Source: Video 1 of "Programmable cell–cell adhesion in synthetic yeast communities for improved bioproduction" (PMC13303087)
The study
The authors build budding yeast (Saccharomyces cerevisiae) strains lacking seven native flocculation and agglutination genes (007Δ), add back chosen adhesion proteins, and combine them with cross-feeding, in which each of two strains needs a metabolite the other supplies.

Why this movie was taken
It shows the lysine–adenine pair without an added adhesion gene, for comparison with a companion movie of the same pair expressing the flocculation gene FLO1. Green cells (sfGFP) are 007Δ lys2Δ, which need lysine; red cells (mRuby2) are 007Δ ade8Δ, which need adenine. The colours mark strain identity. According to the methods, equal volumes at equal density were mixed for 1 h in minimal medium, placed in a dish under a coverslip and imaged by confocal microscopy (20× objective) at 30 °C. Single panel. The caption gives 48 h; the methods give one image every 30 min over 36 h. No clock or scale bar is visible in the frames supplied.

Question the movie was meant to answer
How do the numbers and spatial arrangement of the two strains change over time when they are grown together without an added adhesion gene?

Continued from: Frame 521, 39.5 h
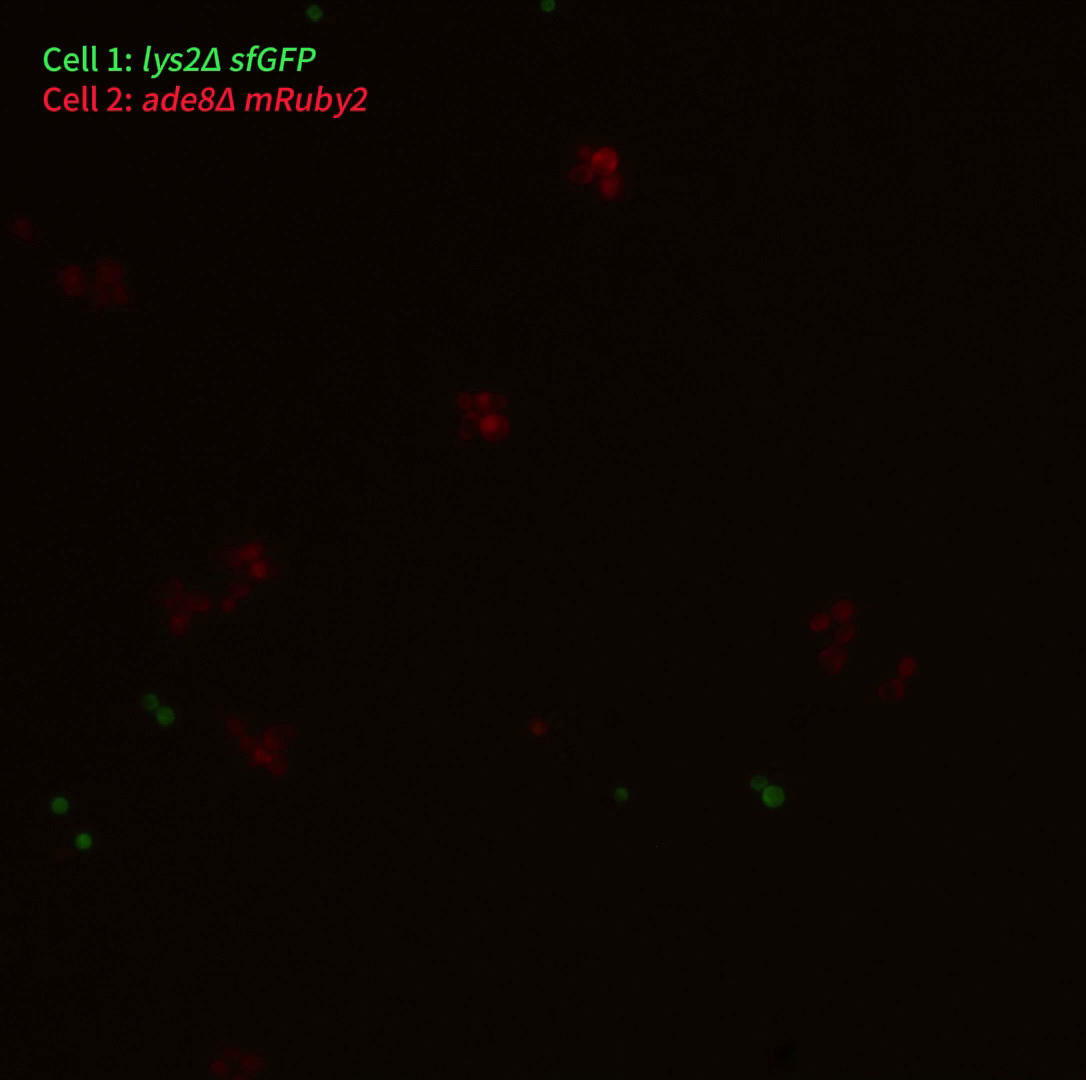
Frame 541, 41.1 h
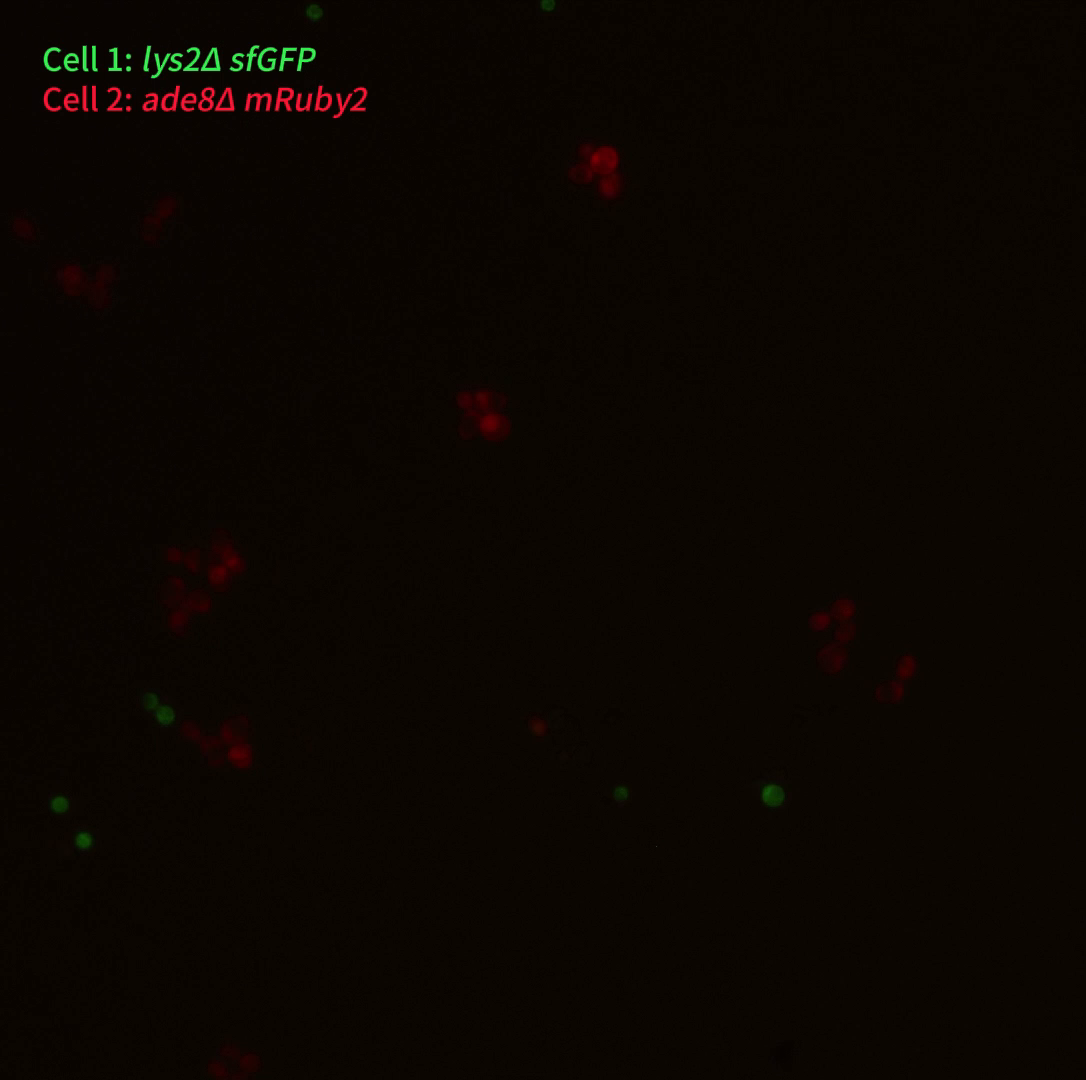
The lys2Δ strain loses another cell, leaving eight fluorescent and still none budding. The small member of the pair left from the trio loses its sfGFP between 39.8 and 40.1 h, while its larger partner stays put. A faint trace remains at its place, so lysis after prolonged lysine starvation is more likely than detachment, even though several ade8Δ families shift in the same interval.

In that same step, the ade8Δ family with the two-body arm swings the arm to its opposite side and then settles close beside its neighbour, the arm still not clearly detached. A faint chain of about three ade8Δ bodies appears beyond another family just as that family thins, so it is probably a released fragment rather than new births.

The earlier wanderer moves again, and by 41.1 h its outstretched bodies almost touch a lys2Δ pair. This is the kind of close encounter that could improve lysine delivery, but without an adhesin it may not last. No clear new bud appears in either strain.

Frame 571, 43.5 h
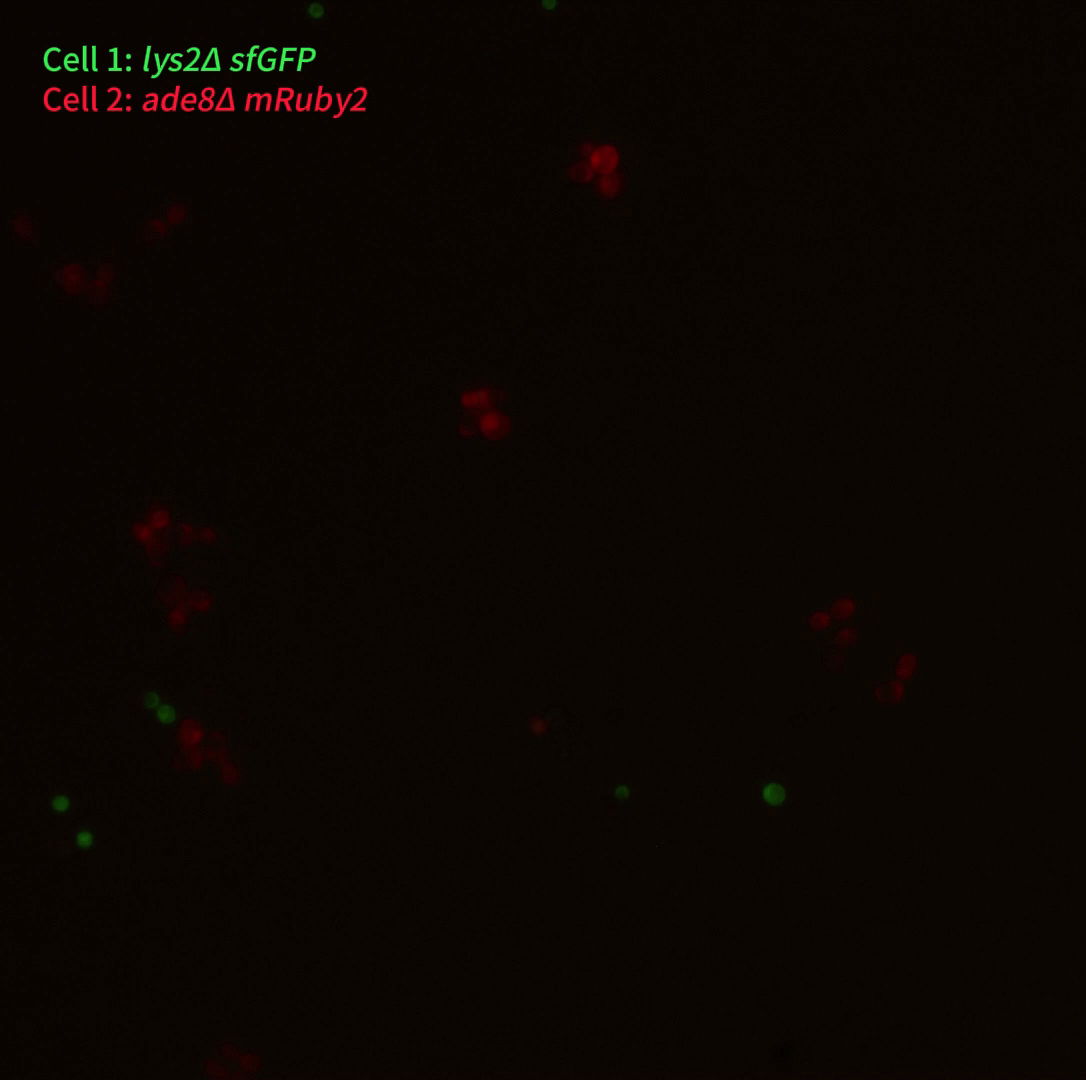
The earlier wanderer brings an ade8Δ family against the lys2Δ pair, putting the two strains about as close as cross-feeding partners can get. The family gets there by turning: its outstretched arm swings away from the pair by 41.5 h, the group rotates about half a turn, and its large cell then lies almost against the lys2Δ cell by 42.7-43.1 h. A small gap is visible again by 43.5 h. Short distance should limit dilution of released lysine or adenine, but no bud appears on the lys2Δ pair, and this is too brief to judge a benefit.

The family with the two-body arm also pivots around its stationary neighbour and shifts about three cell widths, its arm ending on the other side. That close settling was therefore not adhesion, and the arm still seems linked.

In the family nearest the lone large lys2Δ cell, the ade8Δ mother that founded it loses most of its mRuby2 between about 43.0 and 43.5 h, leaving a dim body in place while its neighbours stay put. This resembles the earlier lys2Δ losses and is probably lysis, though a local focus change is possible. All eight lys2Δ cells remain fluorescent and unbudded.

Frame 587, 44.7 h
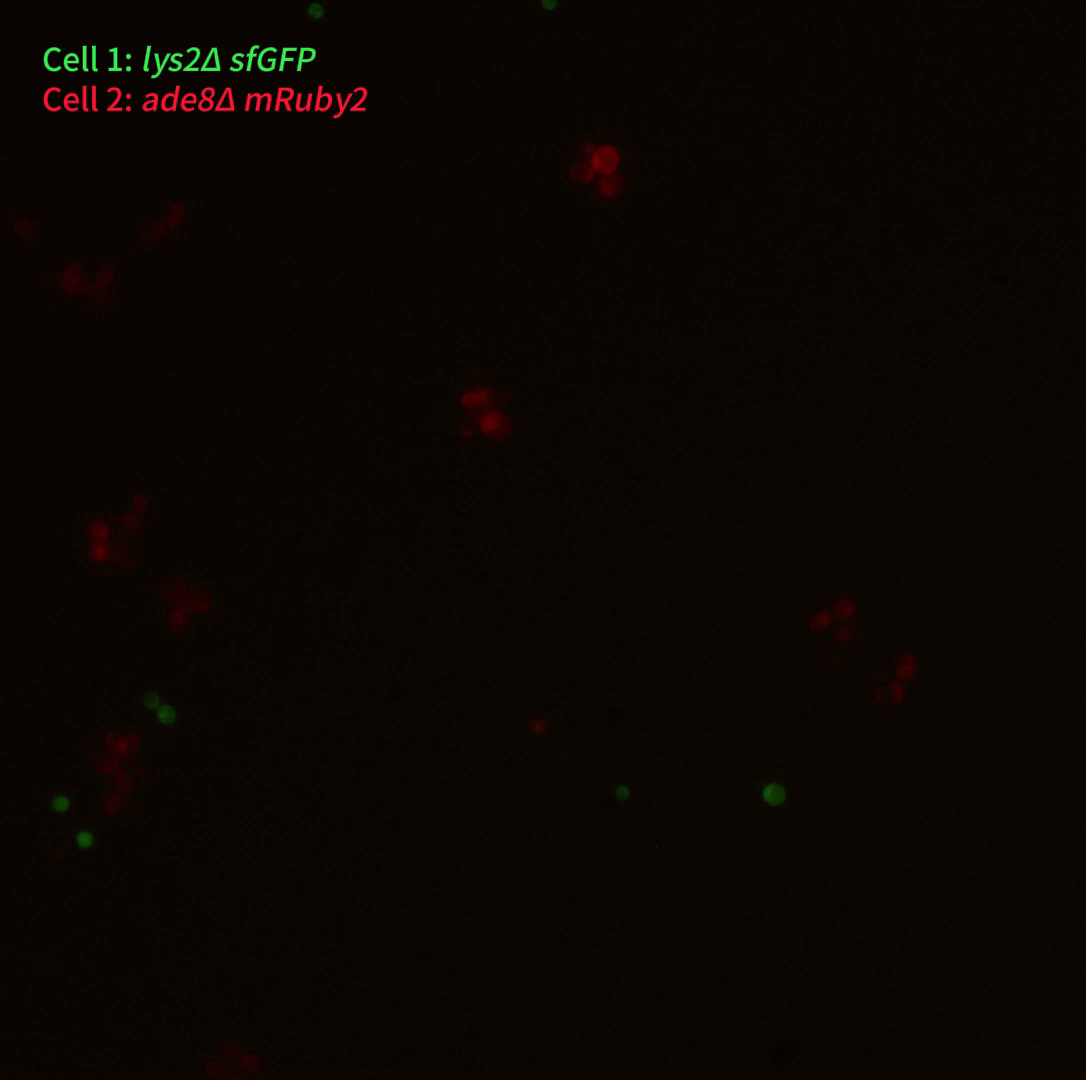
The ade8Δ family that reached the lys2Δ pair does not stay, so the closest meeting of the two strains in these notes lasts only an hour or two. Its arm sweeps beneath the pair between 43.5 and 44.3 h. By 44.7 h the whole group has turned and slid away, leaving roughly a cell-width gap to the pair and a similar gap to another lys2Δ cell. It still lies among four lys2Δ cells, so exchange distances remain short, but none has budded.

The ade8Δ family with the two-body arm moves in the same two steps, leaving its stationary neighbour by about two and a half cell widths and turning with its arm still attached. Shared timing again suggests local fluid flow, acting on families held internally by division-site links.

The ade8Δ mother that faded earlier stays a dim trace at the same site and does not recover, which favours lysis over a brief focus change. All eight lys2Δ cells stay fluorescent and in place, and neither strain shows a clear new bud.

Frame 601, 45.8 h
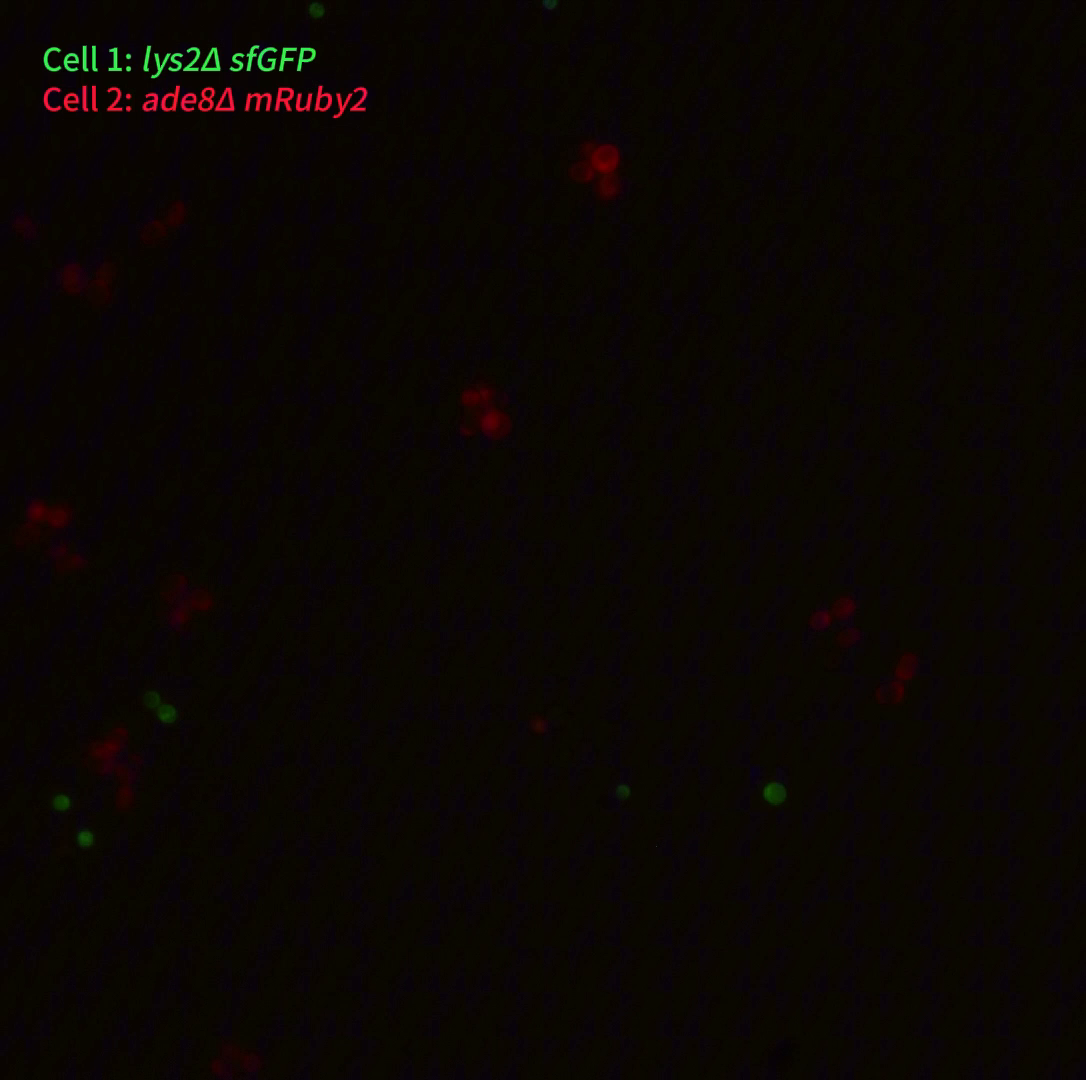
Passive movement still dominates, carrying ade8Δ families around lys2Δ cells that do not respond. The family with the two-body arm slides about two and a half cell widths farther from its stationary ade8Δ neighbour. It creeps at first, then turns roughly a quarter-turn between 45.4 and 45.6 h, bringing its arm to the other side, still travelling with the group. The ade8Δ family among the four lys2Δ cells also pivots in that step, slightly widening its gap to the lys2Δ pair. The shared timing again fits a local pulse of fluid, with mother–daughter links probably keeping each family together.

All eight lys2Δ cells stay in place, fluorescent and unbudded. After more than an hour close to several ade8Δ bodies, none shows growth, though lysine-starved cells might need much longer to resume budding. No clear ade8Δ bud appears either; the slight reporter changes at 45.8 h accompany a field-wide image artefact, so they need not be biological.

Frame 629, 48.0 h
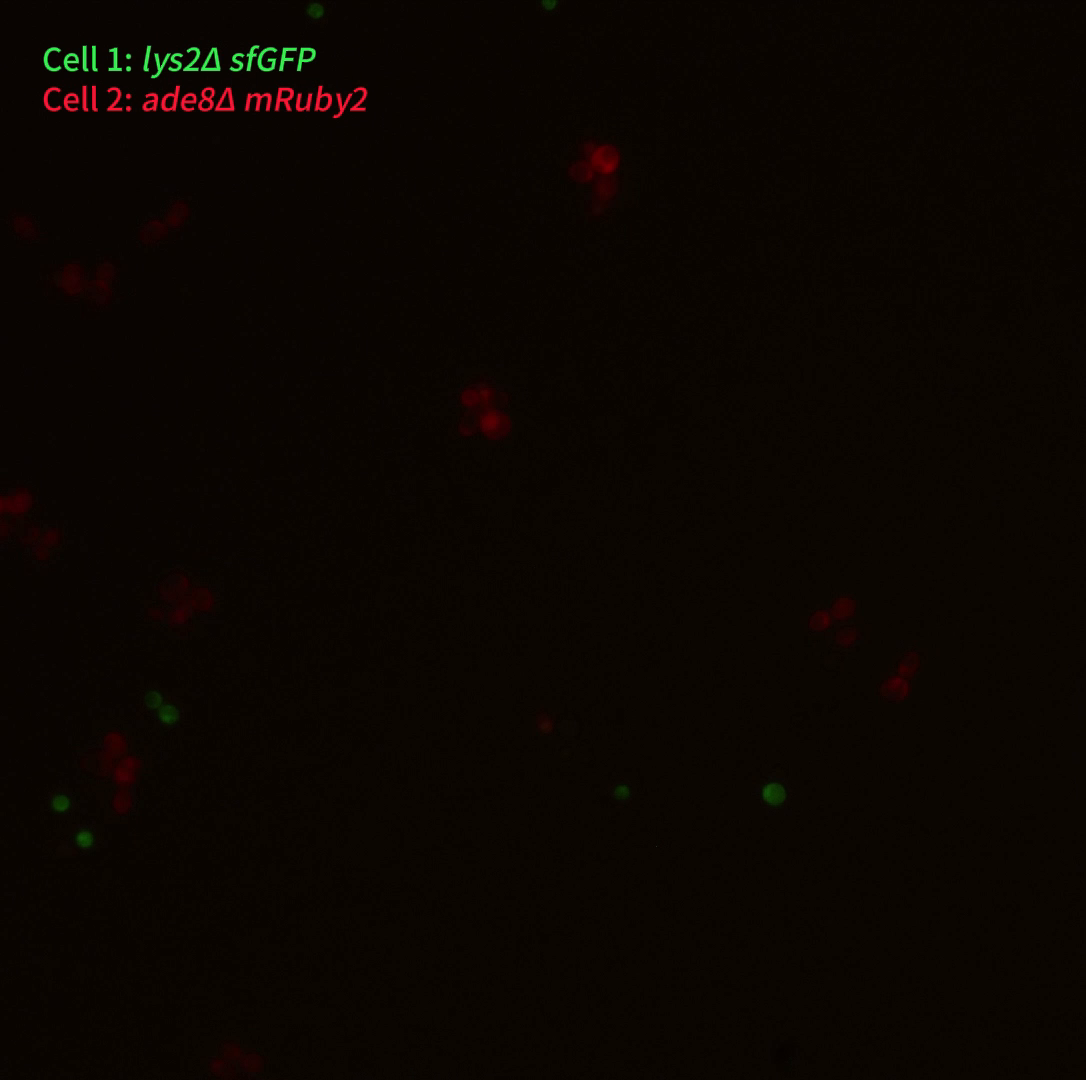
The community ends as it has long been, with ade8Δ families loosely scattered and lys2Δ cells persisting without division. One more pulse of movement, mainly between 46.2 and 46.5 h, carries the family with the two-body arm about one and a half cell widths, partly out of view. In the same step the ade8Δ family among the lys2Δ cells pivots into a more compact shape, again fitting shared local flow; both then nearly stop. Small extra bodies beside the uppermost family and the one above the lys2Δ pair could be late ade8Δ buds or tilted daughters.

From near parity, about nine ade8Δ bodies have become roughly forty, some two doublings in two days. Of the original eleven lys2Δ cells or buds six remain, joined by two that drifted in early, and none clearly produced surviving daughters. Cross-feeding was therefore visibly one-sided at best: ade8Δ cells grew slowly on stored or released purines, but lysine probably never reached lys2Δ cells in sufficient amounts. Whether adhesion would correct this cannot be told from this culture.

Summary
Each strain depends on a metabolite from its partner: lys2Δ cells on lysine, ade8Δ cells on adenine or a related purine. With no adhesin, exchange must cross open medium. At 0.0 h the strains were sparse and near parity, about eleven lys2Δ to nine ade8Δ bodies, and neither clearly divided by 1.4 h. By 7.2 h all six ordinary ade8Δ sites had budded, even far from visible partners. Their visible bodies nearly doubled by 12.4 h and reached about forty by 39.5 h, with little further increase to 48.0 h. Batch-grown ade8Δ cells without purine stop increasing after about two hours [PMC8780165], so budding this prolonged suggests some outside supply. Engineered lys2Δ strains release hypoxanthine while alive and lysine-starved [PMC6402699]; whether these strains do is not shown.

The lys2Δ cells produced no surviving daughters. Five, and one probable bud, lost their sfGFP between 10.0 and 40.1 h, each within about an hour or less and leaving a dim body in place, so they probably lysed. Eight remain: six of the original eleven and two that drifted in early. Family groups of ade8Δ repeatedly drifted, pivoted and split. One lay beside a lys2Δ pair around 42.7–44.3 h, then moved off. Lysine probably stayed limiting throughout.

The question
Without an added adhesion gene, ade8Δ rises about fourfold while lys2Δ declines. The strains stay mostly apart, in scattered single-strain ade8Δ families and isolated lys2Δ cells, and mixed contacts are transient. The 0.0, 12.4, 28.4, 41.1 and 48.0 h frames show the divergence; 42.7–44.7 h shows a close encounter failing to last.

The movie answers clearly for this field, but only partly in general. It follows a few cells in one focal region, and overlapping bodies and drift make counts approximate. About 97 distinct images at 30 min fit the caption's 48 h. It cannot show metabolite exchange. In the prototroph control without adhesin both strains fill the field in 24 h, so the slow growth here probably reflects the auxotrophies. In the companion FLO1 movie the strains start in a mixed clump; ade8Δ rises about sevenfold, but lys2Δ again does not visibly increase. With different starting numbers, the two movies are a loose comparison.

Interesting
First, cells enlarge while dividing little. Two ade8Δ mothers become about a third wider, and a large lys2Δ cell of the trio widens by about a quarter between 7.2 and 48.0 h without budding. Purine-starved ade8Δ cells are also large elsewhere [PMC8780165], and lysine-starved lys2Δ cells fail to restrain growth and die [PMC7470746], which could explain why the lysine auxotroph loses more cells. Moderately sure, since focus affects apparent size; test with z-stacks, vacuole dye, titrated lysine or adenine, and rapamycin.

Second, ade8Δ families move as units, while surviving lys2Δ cells stay put. Residual septum links could hold families together, and the strains may grip the surface differently. Fairly sure of the motion, unsure of the cause; test with chitinase, bud-scar staining, controlled flow and swapped reporters.

Third, the brightest ade8Δ cell never visibly buds. It travels with dim, probably dead bodies, and its mRuby2 fades steadily from about 8 h to under a fifth by 48.0 h, while growing ade8Δ families do not fade away. It may have been damaged from the start and no longer making reporter to replace bleached protein. The missing budding is clear, its meaning uncertain; test with viability dye and recovery in adenine.

